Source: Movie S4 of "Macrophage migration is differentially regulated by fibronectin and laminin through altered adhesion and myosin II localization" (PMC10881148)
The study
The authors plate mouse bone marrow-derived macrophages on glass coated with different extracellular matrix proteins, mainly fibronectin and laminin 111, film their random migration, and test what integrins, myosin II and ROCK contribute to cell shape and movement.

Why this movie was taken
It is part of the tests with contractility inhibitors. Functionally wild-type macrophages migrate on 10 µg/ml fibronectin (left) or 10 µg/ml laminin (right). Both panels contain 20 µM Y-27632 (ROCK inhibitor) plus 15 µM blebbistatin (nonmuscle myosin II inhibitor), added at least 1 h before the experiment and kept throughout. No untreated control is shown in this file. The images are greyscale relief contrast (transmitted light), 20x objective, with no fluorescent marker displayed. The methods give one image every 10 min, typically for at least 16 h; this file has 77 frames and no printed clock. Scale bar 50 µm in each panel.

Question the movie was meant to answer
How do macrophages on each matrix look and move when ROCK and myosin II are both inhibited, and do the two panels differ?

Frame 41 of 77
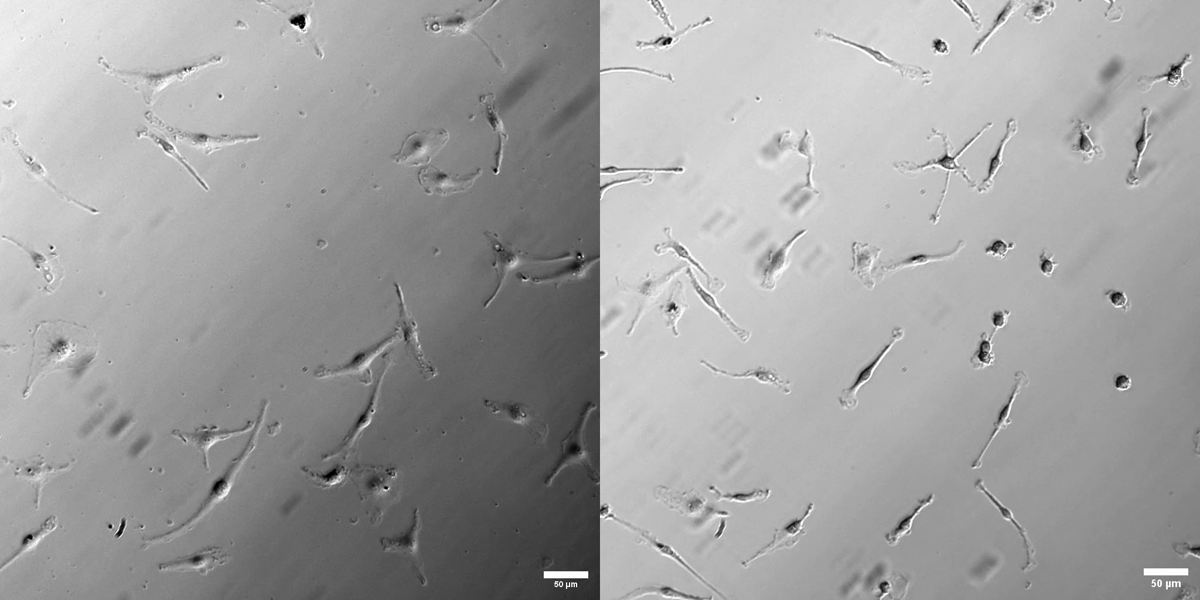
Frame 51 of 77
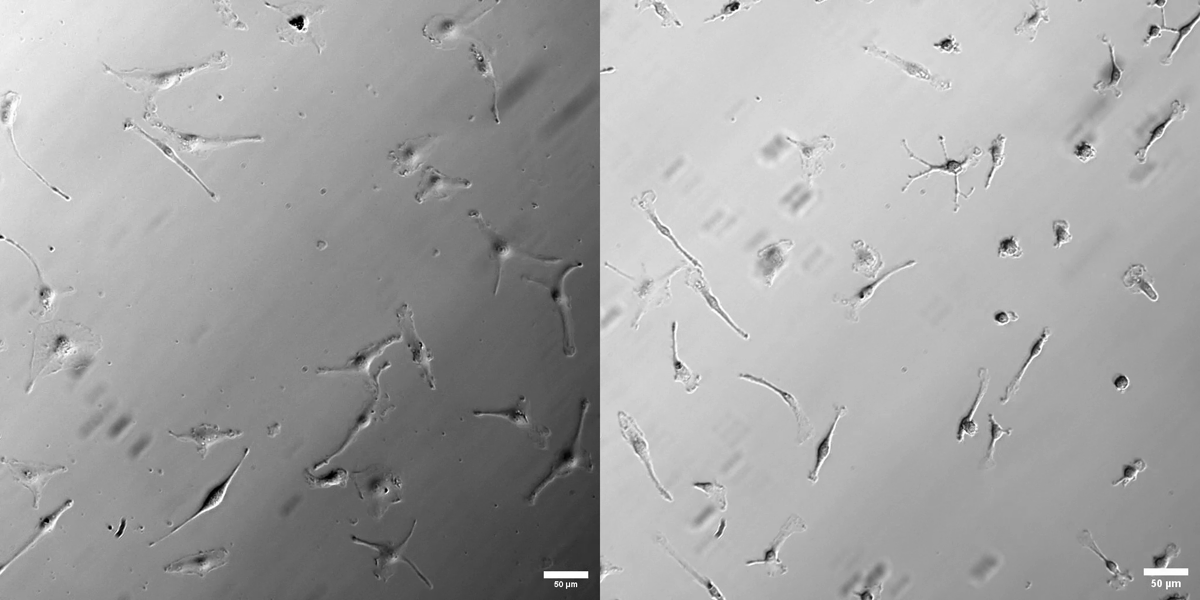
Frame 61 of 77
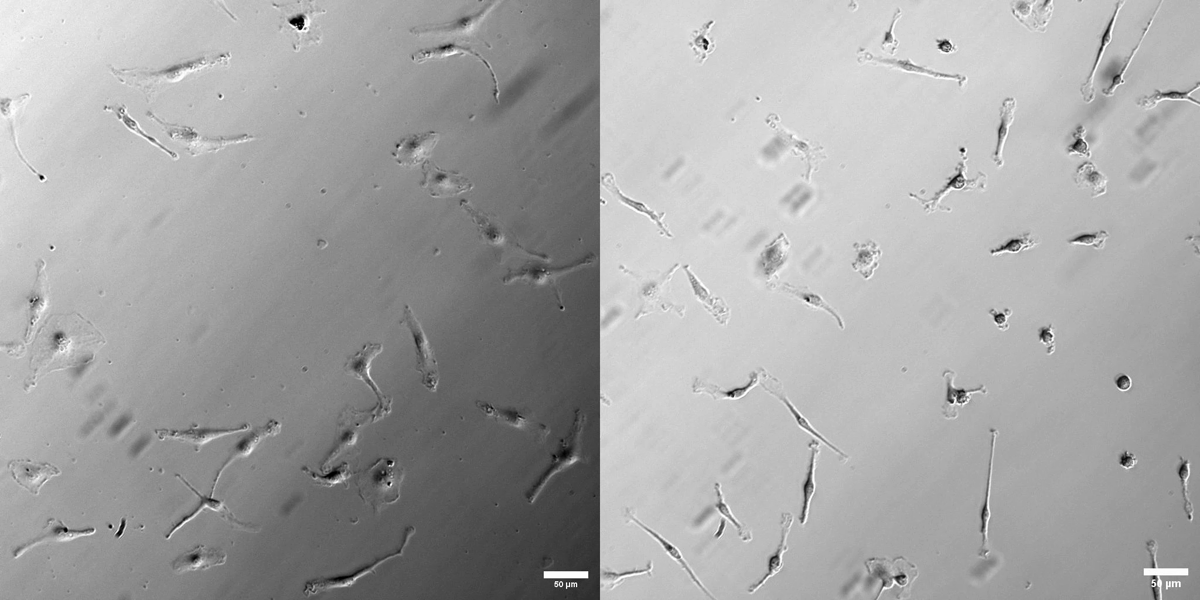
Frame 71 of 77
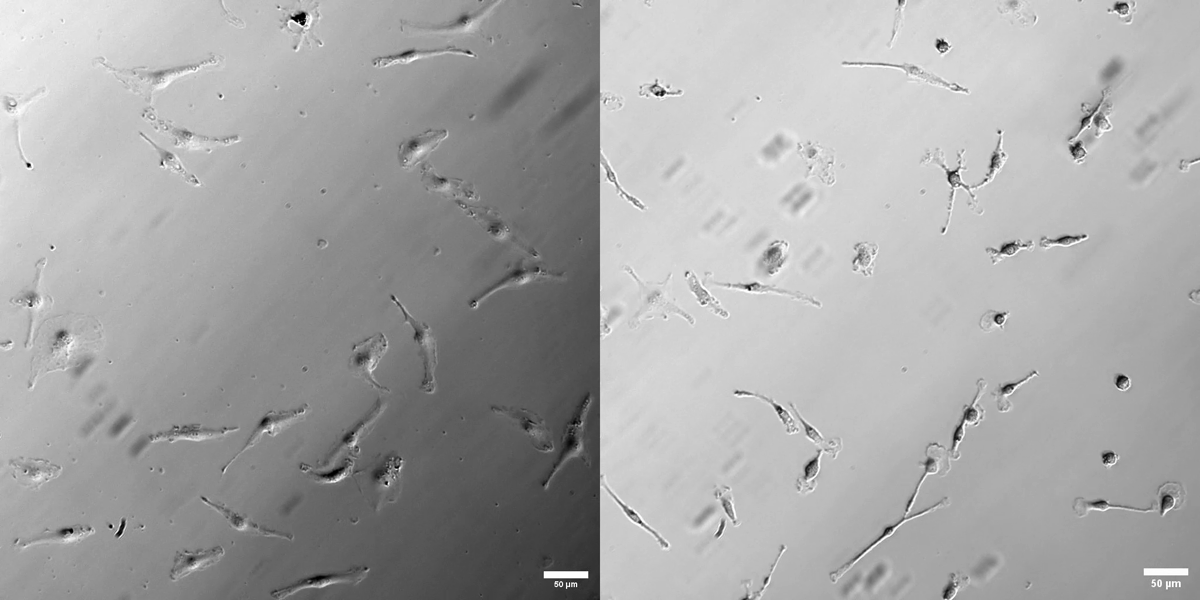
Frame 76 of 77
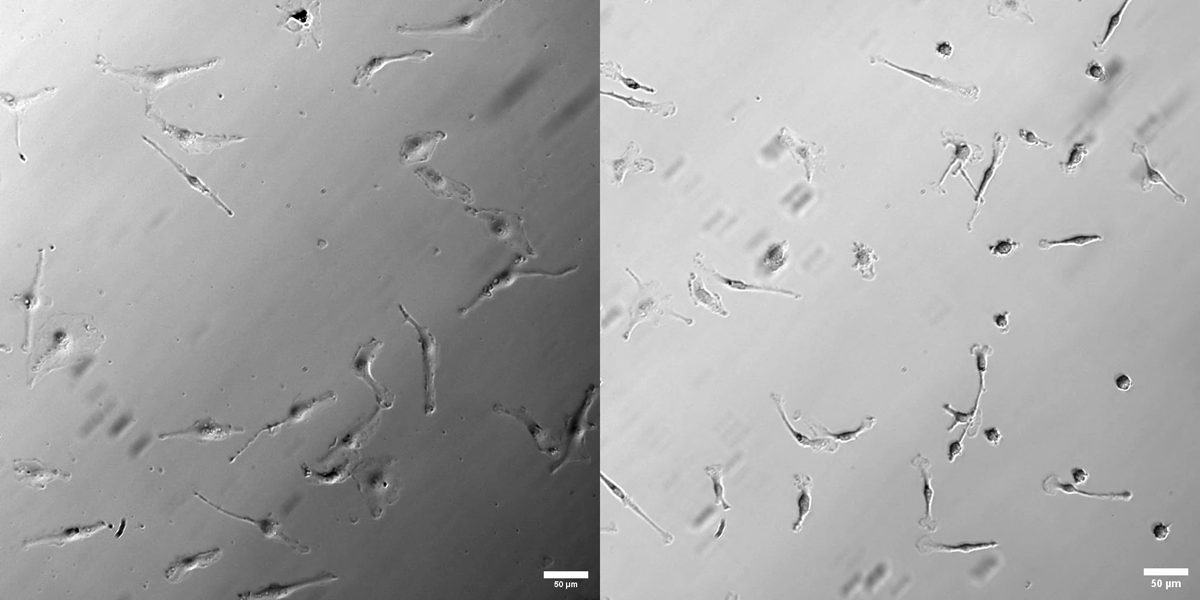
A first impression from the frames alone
A very long fibronectin macrophage rounds, cleaves and separates despite ROCK and myosin II inhibition. Seen: the long anchored cell shortens from both ends around frame 51, rounds on thin retraction fibres by about 52, is two-lobed by about 54, and its daughters spread and separate afterwards. Known: mitotic rounding and furrow ingression normally use RhoA/ROCK and myosin II; adhesion-dependent division without myosin II occurs in Dictyostelium. Inference: cleavage before visible daughter crawling argues against simple traction-driven tearing, so residual myosin activity or a motor-independent furrow is possible.

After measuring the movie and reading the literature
A drug-treated macrophage rounds up and divides
In one movie, one very long macrophage clearly rounds, pinches in two and gives two crawling cells in the presence of two drugs against contraction, and a second cell probably does the same; incomplete inhibition is the likeliest reason but was not tested.

The tests that would settle the mechanism are missing: no DNA, no myosin or p-MLC signal under the drugs, no stronger inhibitor, no count of failed divisions. What follows rests on one clear and one probable event in one movie.

The observation holds. On fibronectin, one cell with a single body can be followed from frame 1 to 50. It is about 220-240 µm long before it retracts from both ends. It rounds on thin fibres at 51-52, shows an equatorial notch at 53, one frame earlier than reported, and is two equal round lobes at 54. The daughters re-spread within 20-30 min and crawl; a thread links them to about frame 67, and they are apart by 68-69. Repeated frames exist, but not in frames 48-61. This is a cell division; chromosome segregation is inferred.

A second, probable event is in the laminin panel. An isolated cell withdraws its processes, is a smooth sphere at 23-25 and two lobes at 26. Area is unchanged at 26 but about 25% larger from 27, which fits equal-volume halves but also an unseen second cell. An S1 control shows a sphere turning into a pair and back, and this pair was not followed to separation, so I give it about 80%.

The reader's inference is partly supported. Cleavage does precede visible crawling, but taut fibres lie along the axis and sampling is 10 min, so traction is made less likely, not excluded.

Residual myosin activity is the best explanation, about 65%. The Methods name S-nitro blebbistatin; C7 nitroblebbistatin has an IC50 of 27.5 µM, and 15 µM was used. That dose alone does not change speed on fibronectin. In HeLa cells low blebbistatin leaves furrowing intact but delays or blocks abscission. Against this, 7.5-15 µM does slow cells on laminin, and the two drugs together slow cells on both matrices, so the treatment is active. The nitro position is inferred. Furrowing without myosin motor activity stays possible.

No certain division was seen in the three other movies screened, but the detector was validated only on the main event, and two movies were not screened. No rate can be given.

The source paper does not mention division; its figure for this experiment, Fig. 5, and Figs 4 and S3 plot migration and shape. The nearest opened paper is PMC7710916. What remains new is small: a case in macrophages under this drug pair, and a caution that 'dual inhibition' need not be complete.

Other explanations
1. Furrow ingression without motor activity or without myosin II (about 15%). For: motor activity reported dispensable in COS-7 cells (Ma et al. 2012, cited). Against: blebbistatin holds myosin weakly bound to actin, so it may also remove cross-linking. Not excluded.
2. Traction by the daughters or pull by the taut polar fibres (about 15% as main cause of the furrow). Against: notch and two round lobes precede visible spreading at 55; the probable laminin event splits as a sphere without visible processes. For: taut fibres lie along the division axis, and 10 min sampling cannot exclude brief traction; adhesion cannot be judged in relief contrast. It may well help the late separation.
3. Overlapping cells or a dying cell (about 3% for the fibronectin event, about 20% for laminin). Against on fibronectin: one body over 50 frames and both daughters motile for more than 20 frames. For on laminin: in S1 a single sphere at frame 30 appears as two at 31-32 and one again at 33, so sphere-to-pair changes also arise without a lasting division.
4. Drug lost with time or light (about 5%): the clear event is about 8 h into filming. Untested.
5. Repeated or spliced frames: excluded for frames 48-61.

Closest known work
Nearest opened: PMC7710916 (review, passages). Low blebbistatin (7.5 µM) allows furrowing but delays or blocks abscission, 25 µM blocks furrowing in HeLa; motor activity reported dispensable in COS-7. Same: a furrow despite myosin inhibition and slow final separation. Differs: cell type, no ROCK inhibitor, molecular markers.
PMC4886532 (opened, passages): C7 nitroblebbistatin IC50 27.5 µM; 25-50 µM of the tested inhibitors stop HeLa cytokinesis. Does not study macrophages.
PMC3343096 (abstract only): model in which traction or myosin II alone can start the furrow.
PMC5735089 (abstract only): detached Dictyostelium furrow but fail abscission.
From memory, not found by search and not opened: Kanada et al. 2005 (blebbistatin-treated HT1080, adhesion-dependent division) and Kosako et al. 2000 (ROCK inhibition delays cytokinesis); leads only.
What is left as new: 1 clear and 1 probable division in bone marrow macrophages under this drug pair, not found in the searches made.

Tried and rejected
A two-disc detector on local contrast did not separate the event from ordinary cells. Lobe correlation at 0.55 gave 479 pairs in the fibronectin panel. A stricter form recovered the event at 53-54 with three other tracks in the whole main movie, and did not flag the laminin event; a looser form gave 23 tracks in the main movie and 20 in S1, read by eye from strips. Most S1 hits were touching or overlapping round laminin cells. S1 fibronectin hits at a lower threshold were not divisions; S2 left gave none, S3 two pairs of meeting cells. One script failed on a syntax error. The laminin pair could not be followed with certainty after about frame 38, when other cells join it. Area constancy was dropped as main evidence because it depends on threshold and, on laminin, fails from frame 27.

